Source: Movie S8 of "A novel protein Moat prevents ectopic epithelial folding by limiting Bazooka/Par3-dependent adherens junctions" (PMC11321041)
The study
The authors characterise a previously unstudied gene, moat (CG14427), in early Drosophila embryos. They compare wild-type embryos with moat mutants, looking at cell-cell junctions, contractile myosin and tissue folding around gastrulation.

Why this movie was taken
It is part of the description of adherens junctions in the mesoderm in the minutes before gastrulation. Live embryos express E-Cad::GFP (grey), which labels spot adherens junctions as bright puncta and the rest of the cell membrane as dim lines. Left panel: wild type; right panel: moat mutant (moat-/-). Both show the mesoderm epithelium face-on, by confocal microscopy. The printed clock (mm:ss) runs from 07:00 to 18:00 over 12 frames, 1 min apart; what time zero refers to is not stated. The z-step was 1 µm; how the planes were combined for the movie is not stated. Scale bar 10 µm.

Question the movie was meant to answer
How do the number, size and brightness of E-Cadherin puncta at cell edges change over time, if at all, and do the two genotypes differ?

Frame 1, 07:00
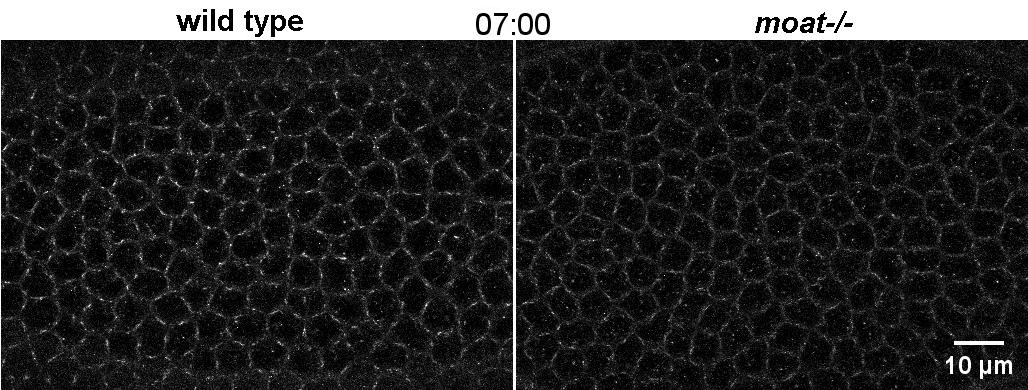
These are presumptive mesoderm cells on the ventral side of the embryo, a single-layered epithelium that will soon fold inward. Each cell adheres to its neighbours through E-Cadherin, whose extracellular domains bind across the cell-cell contact while catenins link its tail to actin. In other work on early embryos, cadherin-catenin complexes assemble into separate spot junctions near the apical end of the forming membrane, together with Bazooka and Canoe (PMC11006394). In the mesoderm, Snail then promotes junction loss, while apical myosin, sustained through Fog and T48, stabilises the junctions and draws them apically (PMC7054018). Spot junctions matter because they carry myosin tension from cell to cell, so the experiment asks whether Moat influences how they are built or maintained before contraction starts.

Both epithelia are still at rest: the cells are rounded polygons, roughly 7 µm across and similar in size, with no sign of apical constriction. Wild-type cells already hold E-Cadherin in short, bright clusters, about one strong cluster per 10 µm of contact, separated by dimmer membrane. Mutant contacts are about a fifth fainter on average and carry very few clusters of that brightness. Small dots that may be vesicles lie inside cells of both genotypes, in similar numbers. Mutant junctions may therefore be less clustered already, although a small difference in stage, focal depth or reporter level could produce part of the same contrast.

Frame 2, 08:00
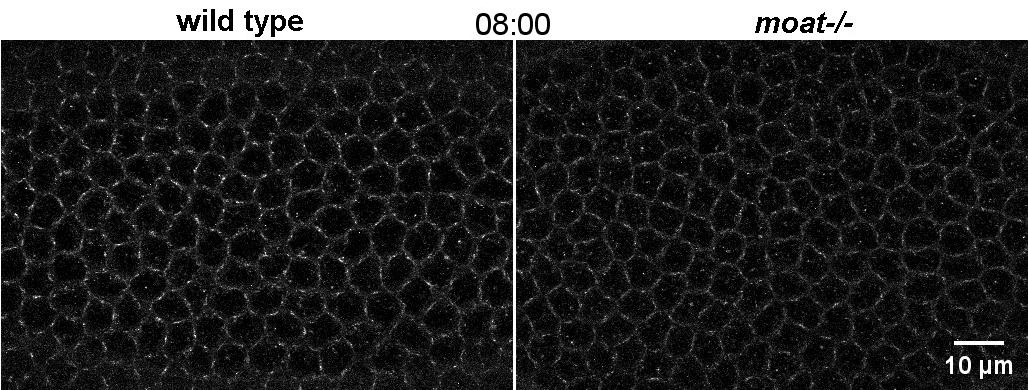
Neither epithelium has begun to contract: over this minute the cells keep the same neighbours and nearly the same apical outlines, so any difference in their junctions is not yet a consequence of apical constriction. Within that stable wild-type lattice, E-Cadherin remains gathered into short clusters along the contacts, but many of the brightest spots do not reappear at the same place or strength. The clusters are probably still small and mobile, merging, splitting or exchanging cadherin through endocytosis; drift through the focal plane could also swap which ones are visible, and one-minute sampling cannot separate these.

Mutant contacts still carry fainter, more even E-Cadherin with few strong clusters, and dots remain inside the cells. That the contrast persists makes a momentary fluctuation less likely, but a difference in stage, depth or reporter level remains possible.

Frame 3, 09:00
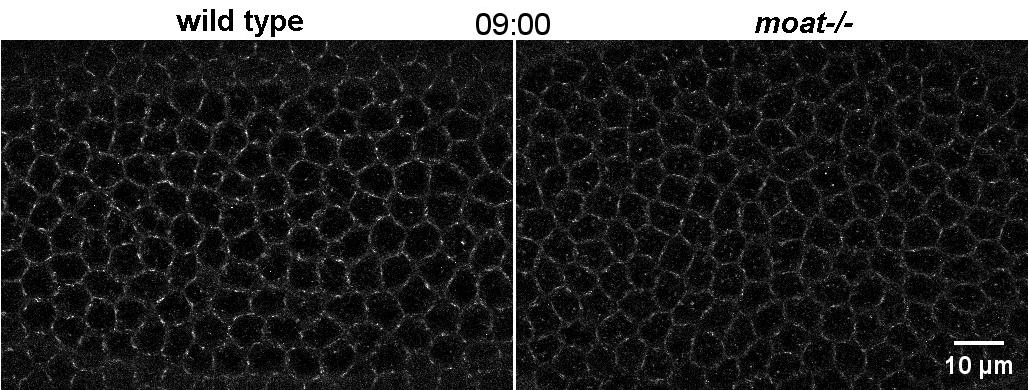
Both epithelia are still in the pre-contraction phase: cells keep their packing and show no coordinated narrowing. In wild type, a few outlines shift slightly, which could be uneven cortical tension or a small change in the optical section. E-Cadherin remains concentrated in discrete clusters separated by dimmer membrane, with some contacts carrying several small clusters and others one or two brighter ones. Individual bright spots again change position or strength, but the clusters do not clearly grow or fuse into a continuous belt, so spot junctions are probably being remodelled rather than steadily built up.

Mutant cells keep closed, recognisable contacts, and a few appear slightly crisper, so E-Cadherin still reaches the membrane without Moat. It remains dimmer and less clustered there, and dots persist inside the cells. This would fit a defect in gathering or retaining cadherin at spot junctions rather than a complete loss of adhesion, but the dots alone do not show increased endocytosis.

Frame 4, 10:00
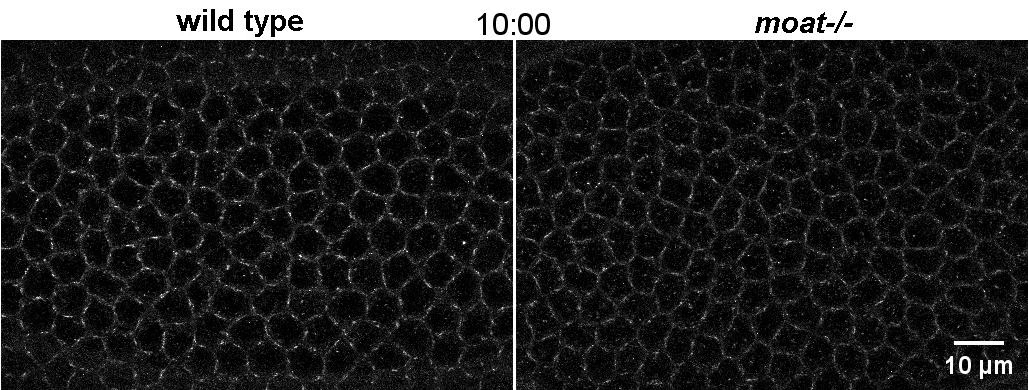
Both epithelia are still holding their shape before contraction, with no concerted narrowing of cell apices. Wild-type cells keep the same neighbours while their outlines flex slightly, as expected if cortical tension is low and locally uneven.

Several wild-type E-Cadherin clusters can be matched at nearly the same sites on the same contacts, about four in ten of the brightest, while others fade or appear nearby. This tempers my earlier emphasis on remodelling: at least some spot junctions probably last longer than a minute, perhaps held by cis and trans cadherin binding and links to actin, while weaker clusters turn over or leave the focal plane. There is still no sustained gain in cluster size or brightness.

Mutant contacts remain continuous but faint and finely speckled. The slight crispness seen at 09:00 has been kept rather than lost: the few strong clusters are a little more frequent than at 07:00, though still about sevenfold sparser than in wild type. Without Moat, cells keep cadherin at their contacts and may be gathering it slowly, but the gain is too small and patchy to be sure of yet.

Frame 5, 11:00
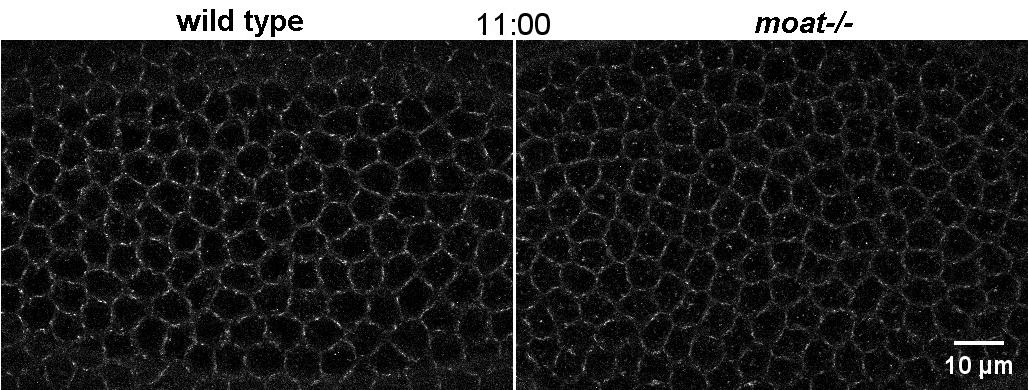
Both epithelia remain in the pre-contraction phase. Wild-type cells bend and round their contacts slightly but keep their neighbours, and no group of apices narrows together. This fits small, local imbalances in cortical tension rather than the start of ventral furrow contraction.

Several strong wild-type E-Cadherin clusters stay on the same contacts as these shift, including a pair on neighbouring edges. This supports the idea that some spot junctions outlast a minute and move with the membrane, probably because cadherins bound across the contact hold each other in place. Other clusters dim or break into finer dots, and strong ones are slightly sparser than a minute ago, about 0.9 rather than 1.05 per 10 µm of contact. Loss may be edging ahead of assembly, though a slight focus change or small overall dimming could do the same.

Mutant contacts move just as modestly and stay closed, but their cadherin remains finely speckled. Cell packing therefore holds without Moat at this stage, while strong clustering still lags behind wild type.

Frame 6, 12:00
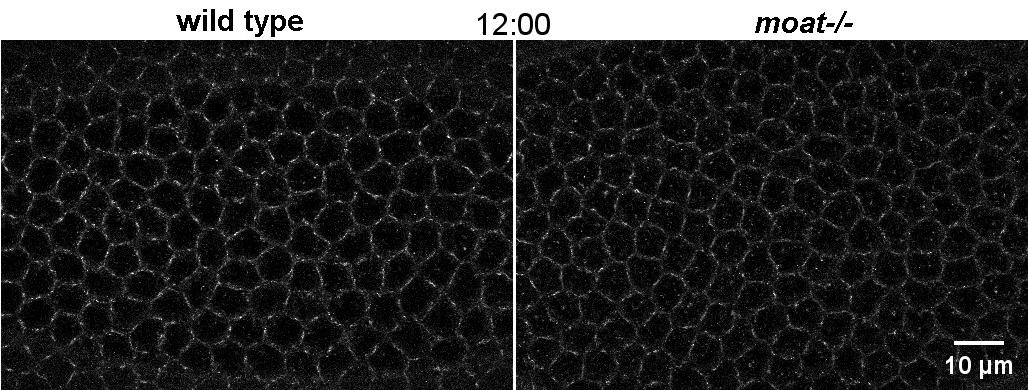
Neither epithelium has entered coordinated apical constriction. Wild-type cells keep the same neighbours while individual outlines flex; one narrow cell, for example, looks rounder and wider a minute later, without a matching contraction spreading through the cells around it. This uneven, undirected give-and-take probably reflects local differences in cortical tension, although a slight change in optical section could also alter an outline.

Wild-type E-Cadherin still sits in separated clusters. Short, strong ones now mark several contacts where the signal was finer or placed differently, while other contacts have lost their brightest spots. Redistribution therefore continues without a clear tissue-wide gain, and one-minute sampling still cannot tell new assembly from clusters sliding along the contact or into focus.

Mutant contacts stay closed and mostly finely speckled, with scattered internal dots, but a few more strong clusters now stand out on them. These remain about four times sparser than in wild type, a smaller gap than at the start. Five minutes of similar cell packing make a very brief delay in the mutant less likely, though not a longer one or a reporter-level difference.

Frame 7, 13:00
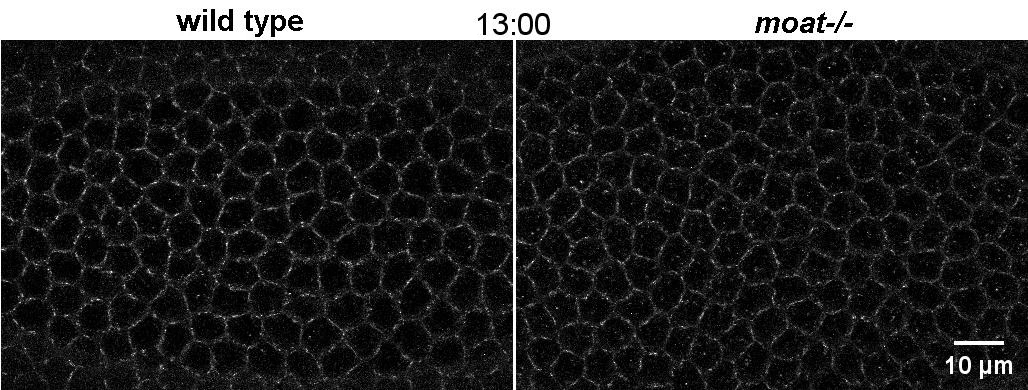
Wild-type E-Cadherin is dimming along whole contacts, so fewer clusters stand out strongly, while the contacts stay closed and no group of apices narrows together. Strong clusters have thinned a little further, continuing the slow fall since 11:00 rather than dropping suddenly. Average contact signal is down with them, and the clusters stand out from their own contact about as well as before. The cells therefore seem to hold less visible cadherin per contact, without clearly dispersing what remains. In other work, Snail promotes junction loss in mesoderm until myosin stabilises the junctions (PMC7054018), so this could be an early sign of that process; bleaching or a focus shift relative to the thin layer of spot junctions remains possible.

Mutant contacts do not dim. They remain continuous and finely speckled, with dots inside the cells, but small peaks now stand out from the contact about as well, relative to its mean, as in wild type. The genotypes look more alike because wild type has dimmed and also because cadherin without Moat is becoming modestly more clustered.

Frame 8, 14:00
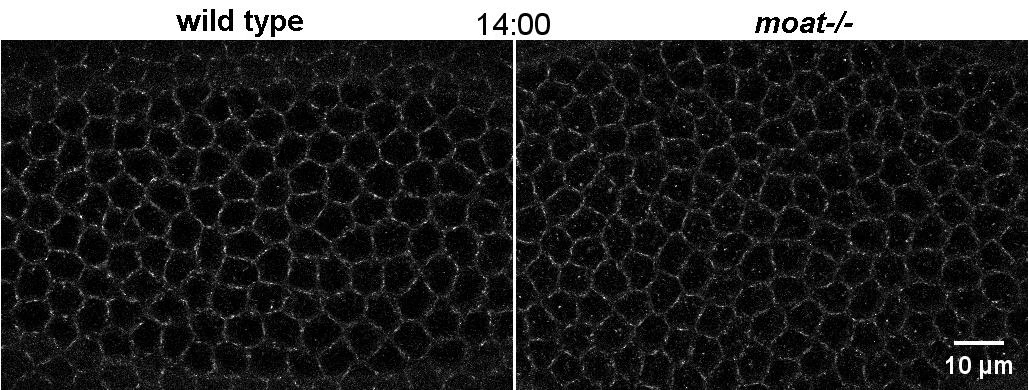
Wild-type E-Cadherin keeps fading slowly. Most contacts carry fine, moderately bright dots, and strong, short clusters have fallen to about half their density in the first minutes, although one now brightens beside a cell corner. Cadherin clusters are probably still assembling locally while the whole contact loses signal. Snail-dependent junction loss, known from other work, remains a plausible cause, though bleaching or a lasting drift of the optical section away from the junction layer would look similar.

Wild-type cells keep the same neighbours, and their outlines bend only locally. Small apices lie among larger ones without a spreading group of constricting cells, so tissue-wide tension is not yet evident.

Mutant contacts remain closed and finely speckled, with dots inside the cells. Their few strong clusters do not increase over this minute, but they stay more frequent than at the start and their contacts have not dimmed. The early gap between the genotypes has therefore narrowed from both sides, with wild type still ahead in strong clusters.

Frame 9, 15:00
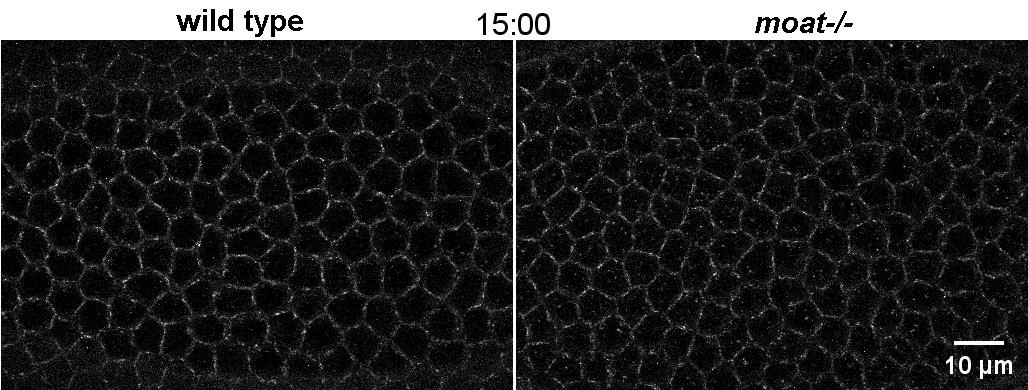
Wild-type mesoderm keeps its fainter E-Cadherin contacts, and its very brightest clusters thin a little further. Most contacts carry strings of small, moderately bright dots. The few strong clusters keep changing: the bright spot inside a cell's outline at 14:00 is gone, while short, bright clusters now mark contacts elsewhere. Local turnover therefore continues within a gradual overall dimming, which Snail activity might produce, although bleaching or a change in focal depth would fit too.

Wild-type cells still reshape locally. That same cell has rounded slightly with almost no change in apical area, and its neighbours are retained; typical apices change by only a few per cent over the minute. Such small, undirected adjustments suggest tension is still uneven, not yet coordinated across the mesoderm.

Mutant contacts remain closed and finely speckled, and dots persist inside the cells, somewhat more conspicuously than in wild type, whose cell interiors have become darker. Strong clusters on mutant contacts are slightly more frequent again, so cadherin without Moat still appears to be gathering slowly rather than standing still.

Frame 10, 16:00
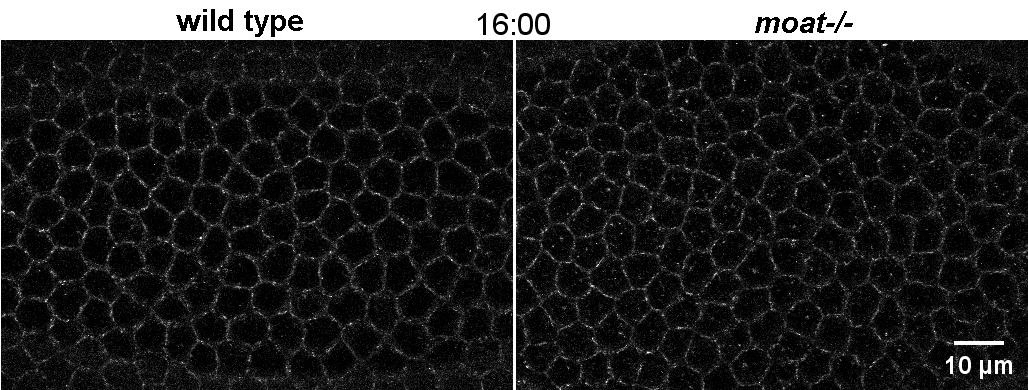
Wild-type mesoderm loses more of its strong E-Cadherin clusters. Several short, bright clusters present at 15:00 have thinned into fine dots along closed contacts, leaving about a third of the density seen in the first minutes. The slow decline, possibly Snail-driven, therefore continues. A few contacts are locally diffuse, so a change in optical section could account for part of the dimming. One strong cluster remains at nearly the same site on its contact and now looks more compact. Some clusters are therefore probably stably held, perhaps by cadherin bound across the contact, while weaker ones disperse or fade.

Wild-type cells keep their neighbours. One widens while others reshape, without a group of apices narrowing, so tension is still not coordinated.

Mutant contacts stay closed and beaded, with dots inside the cells, and their brightest peaks stand out a little more than a minute ago. Contacts in the two genotypes look alike, through fading in wild type and slow gathering without Moat.

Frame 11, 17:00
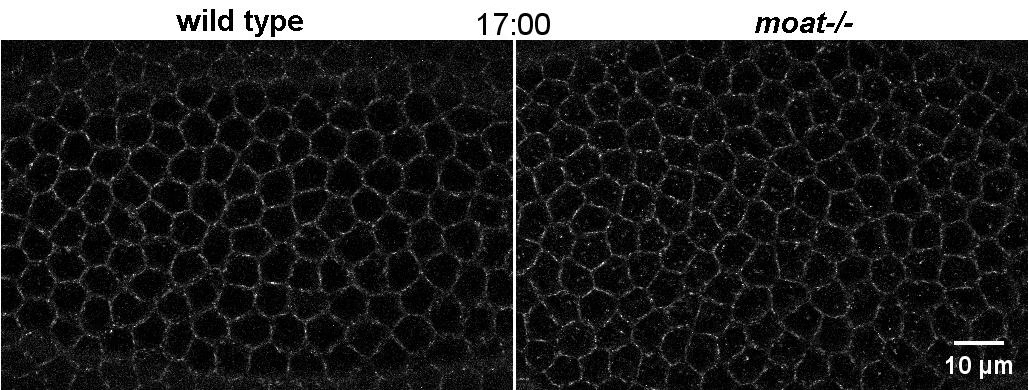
Mutant cells gather more E-Cadherin into bright stretches along their contacts, enough that strong clusters are now slightly more frequent than in wild type, though still less than half as frequent as wild type had early on. Several borders that were diffuse at 16:00 are now closed, finely beaded lines, with neighbours retained. Average signal at mutant contacts has hardly changed since 07:00 while its peaks have risen, so existing cadherin is probably being concentrated. Membranes straightening into the optical section could do part of this, and the gain is uneven across the field. It extends a slow rise present since the early minutes, which favours progressive assembly over a fluctuation. Dots persist inside mutant cells, which fits a vesicular pool but does not show which way it is trafficking.

Wild-type contacts are mostly finely dotted, with isolated strong clusters, including a short bright stretch on one contact, and have faded slightly further. Neither tissue shows a group of apices narrowing together, so coordinated constriction is unlikely to explain these changes.

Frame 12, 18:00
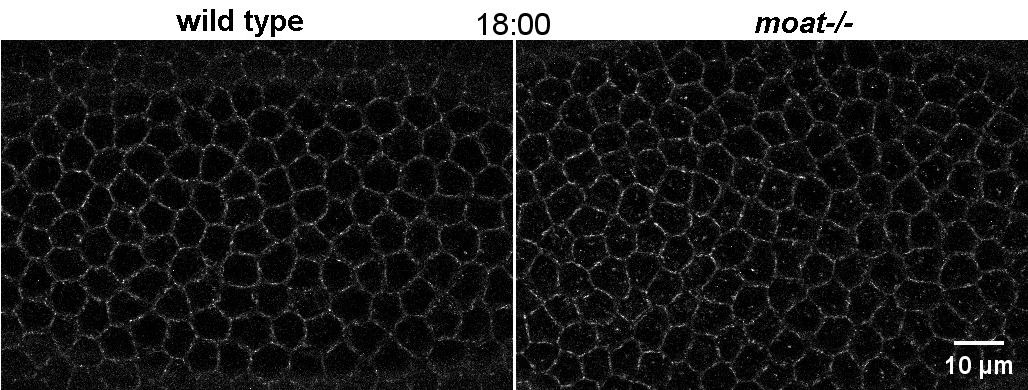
Mutant cells keep the better-defined contacts they showed at 17:00, and more borders carry short, bright E-Cadherin stretches, including one at the edge of a cell that has rounded up. Strong clusters are now somewhat more frequent than in wild type, about 0.5 against 0.3 per 10 µm of contact. Cadherin is therefore gathering without Moat, although membranes straightening into the optical section could contribute. Mutant apices have also widened by about a tenth since 07:00, with neighbours retained, which is the opposite of constriction. Internal dots persist, so any gain at contacts has not visibly emptied that pool.

Wild-type contacts stay closed and finely dotted, with few strong clusters. Neither mesoderm narrows its apices together, so the movie ends before visible coordinated constriction. Across these eleven minutes, wild type starts with more and brighter clusters and fades, while the mutant starts with few and gains, so the two converge and then cross. Moat may help clustering begin on time, but a difference in stage would give a similar delay, and depth or reporter level in one embryo per genotype could account for part of it.

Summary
Presumptive mesoderm cells hold together through E-Cadherin, which binds across contacts and, via catenins, links to actin. Its spot junctions are known from other work to carry myosin tension between cells during folding. This movie shows the preceding phase: from 07:00 to 18:00 cells keep their neighbours, and outlines flex locally without coordinated apical narrowing. Mutant apices even widen by about a tenth.

From 07:00 to 10:00, wild-type cells hold about one strong E-Cadherin cluster per 10 µm of contact. Some stay at recognisable sites while others fade or appear, suggesting a mixture of stable and changing junctions. From 11:00 the strong clusters thin steadily, to about 0.3 per 10 µm by 17:00–18:00, while contacts as a whole dim by about a sixth. Snail-dependent junction loss is a possible cause, but was not tested here; bleaching or a focus change could also contribute.

Mutant cells also keep closed contacts, so E-Cadherin reaches the membrane without Moat. It begins fainter and finely speckled, with almost no strong clusters (0.05 per 10 µm). These become slowly more frequent through the movie, reaching about 0.5 per 10 µm, while average contact signal hardly changes.

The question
The puncta do change, in opposite directions in the two genotypes. Wild type starts with many more bright clusters (compare 07:00 and 10:00), then loses brightness gradually; the mutant gains, and strong clusters are slightly more frequent in it by 17:00–18:00. The total number of puncta, faint ones included, is similar in both, about 5.5 to 7 per 10 µm, so the difference lies mainly in brightness, and in size at a fixed brightness level. The wild-type fall is largely proportional dimming: raising its last frame to the early contact brightness restores the early count. Relative to its own contact brightness, mutant clustering starts at about half of wild type and matches it by about 13:00. Moat may therefore promote early clustering or its timing, but one embryo per genotype and uncertain matching of stage, depth and reporter level leave this unsettled. Two companion movies of the study (S7 and S9; I could not confirm their tissue) show larger, brighter clusters in the mutant, so Moat cannot be assumed to promote clustering everywhere.

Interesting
1. E-Cadherin dots lie inside cells of both genotypes, in similar numbers at first. They look more conspicuous in the mutant later, largely because wild-type interiors darken. They could be endocytic or secretory vesicles, or cadherin not held at junctions. I have moderate confidence in the late difference, low in its cause. Rab5, Rab11 and Golgi markers, surface E-Cadherin labelling and blocked endocytosis would help.

2. Mutant cadherin becomes concentrated into brighter stretches without more average contact signal, and overtakes a fading wild type. Junction assembly could be delayed, or the membranes could be straightening into the section. Confidence is moderate for the gain, low for its cause, since it is uneven across the field. Longer full-depth stacks, aligned by furrow depth and imaged with myosin, would test this.

3. About four in ten bright wild-type clusters recur at nearly the same site after a minute early on, and about two in ten late, well above chance, while cells reshape without visible neighbour exchange. Stable clusters might anchor contacts during uneven tension. Confidence is moderate for persistence, low for the anchoring role. Imaging every few seconds, photobleaching of single clusters and laser cuts in both genotypes could test it.

